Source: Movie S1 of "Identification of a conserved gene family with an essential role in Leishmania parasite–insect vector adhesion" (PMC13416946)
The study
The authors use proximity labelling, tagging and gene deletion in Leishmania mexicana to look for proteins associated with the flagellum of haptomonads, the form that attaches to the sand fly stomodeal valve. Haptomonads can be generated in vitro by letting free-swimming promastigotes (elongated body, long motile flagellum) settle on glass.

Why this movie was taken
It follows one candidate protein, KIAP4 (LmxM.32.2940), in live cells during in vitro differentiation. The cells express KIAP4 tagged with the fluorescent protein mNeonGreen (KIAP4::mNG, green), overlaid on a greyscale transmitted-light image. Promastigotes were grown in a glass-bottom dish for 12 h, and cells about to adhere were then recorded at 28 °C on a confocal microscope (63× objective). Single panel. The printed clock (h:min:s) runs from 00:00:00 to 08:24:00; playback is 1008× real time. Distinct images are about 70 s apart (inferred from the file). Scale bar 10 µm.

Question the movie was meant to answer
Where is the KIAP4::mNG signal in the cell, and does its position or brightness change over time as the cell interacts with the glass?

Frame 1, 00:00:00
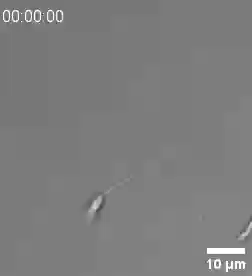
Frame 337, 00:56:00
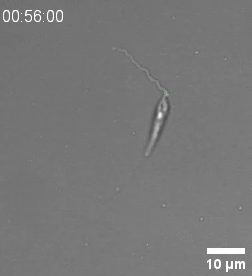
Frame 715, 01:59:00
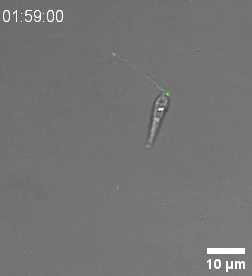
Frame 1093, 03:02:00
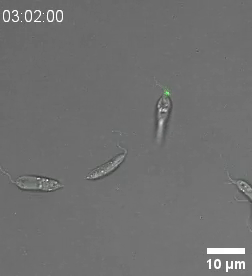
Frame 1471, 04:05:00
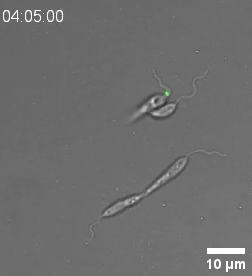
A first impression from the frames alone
The axoneme slides past a KIAP4-marked contact that stays fixed on the glass. Seen: the bend stays nearly still on the glass while the segment behind it shrinks from about 11 to 2 µm and the segment ahead lengthens to about 18 µm. KIAP4 is visible at the bend from 0:43-0:45, during the last part of the approach. The marked place therefore changes its position along the flagellum while staying put on the glass. Inference: the early contact is not rigidly coupled to the axoneme, so KIAP4 is either in a membrane-linked clutch or exchanging continually. Gliding stops as the signal rises, as expected if coupling becomes rigid, though focus confounds the exact timing. The source of traction is unknown.

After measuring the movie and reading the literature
Parasite slides its flagellum through a fixed anchor
One Leishmania cell drew its body up to a spot fixed on the glass while the flagellum, roughly constant in length, passed that spot, which became visibly marked with the adhesion protein KIAP4 only late in the approach; the same group has already published this behaviour for three other adhesion proteins.

What cannot be tested comes first. There is one cell, no landmark on the axoneme, and no bleaching or inhibitor; the other three movies are midgut dissections. The mechanism is therefore untested.

What is seen is clear. To become a haptomonad, a promastigote must bring its body to the place where its flagellum sticks. In this cell, between 0:37 and 0:47, the flagellum behind the spot falls from 10.2 to 2.7 µm and the flagellum beyond it rises from 9.5 to 17.3 µm, with the total near 20 µm. My first trace failed after that. Forced through the contact, it gives 19.3 µm beyond the spot by 0:56, while the distance from the spot to the body's flank drops to 1.5 µm. Glass debris is steady to 0.2 px and the clear green centroid mostly stays within half a pixel. Balanced loss and regrowth would need about 0.75 µm/min at both ends, which is implausible. About 3 µm of the passage happens while green is visible.

Several measurements narrow the claim. The cell had two green-marked contacts and slid through only one. The first held the body 16.3-16.8 µm away for 16 minutes, then released, and its green vanished. The second became pinned only around 0:39-0:44, after the cell had begun to advance. Green is first clear at 0:45, but compression removes weak colour, so this is a latest possible onset. Approach levels off by 0:54-0:56 with the body at the spot, before the one-step brightening at 0:59; arrest by rigid coupling is not supported. Beating and motor traction remain open as the power source, as does KIAP4 exchange.

The source paper prints this cell in Fig. 3D at 56-minute steps, which skip the slide. Its text reports KIAP4 accumulation resembling KIAP1-3 and does not describe sliding. Figs 1 and 4 show mature localisation and adhesion counts.

The behaviour is published. The nearest paper says the KIAP1/KIAP3 adhesion point stayed fixed to the substrate while the flagellum moved freely and the body moved to it, and raises a traction force. An earlier one says the attachment region appeared to slide along the flagellum, and that early adhesion is reversible.

Conclusion: a real instance of known behaviour, now with KIAP4. What is left as new is a length budget for one cell and the order of events at two contacts.

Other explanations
(1) Loss at the base plus growth at the tip: needs about 0.75 µm/min at both ends, exactly balanced; total constant. Implausible, about 2%; strict exclusion needs a landmark.
(2) Drift or focus makes the spot look fixed: debris steady to 0.2 px to frame 331. Under 1%.
(3) Flagellar beating moves the cell and the contact is a passive guide: distal arm changes shape between frames and the cell advanced before the point was pinned. Not excluded, about 40% as power source. 
(4) IFT or membrane motor traction, as in Chlamydomonas gliding: compatible, no direct evidence, about 40%.
(5) Arrest because coupling becomes rigid as KIAP4 rises: approach levels off by 0:54-0:56 (flank 1.5-1.7 µm), before the one-step jump at 0:59; running out of proximal flagellum suffices, and focus/display may cause the jump. Not supported, about 10%.
(6) Exchange keeps KIAP4 at the spot: KIAP1 showed no FRAP recovery in the plaque, weak evidence against; KIAP4 and early contacts untested.

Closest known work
Nearest: PMC11322530 (opened; Nat Commun 2024). KIAP1 and KIAP3: 'This adhesion point remained fixed to the substrate, whilst the flagellum moved freely resulting in the movement of the cell body to this adhesion point'; KIAP2 similar, 'potentially requiring a traction force'. Same species, assay and phenomenon. Left as new: the tagged protein (KIAP4) and a length budget for one cell.
PMC10195081 (opened; eLife 2023): stage 3, 'the attachment region appeared to slide along the length of the flagellum'; early stages reversible, 10 adhering cells, no KIAP marker.
PMC3679542 (opened): Chlamydomonas gliding on surface-held IFT trains; analogy only.
PMC11520290 (opened): Crithidia, contact near the flagellar pocket; no sliding passage found.

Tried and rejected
First trace after 0:47 shortcuts the bend; replaced by a trace forced through the contact and a body-flank distance. Lack of green before 0:43 as proof of absence: rejected, chroma is quantised to zero. Rigid coupling from the brightness jump: rejected, approach had levelled off before it. Repetition in S2-S4: wrong kind of movie. A general rule that KIAP4-marked contacts slide: narrowed to 1 of 2.

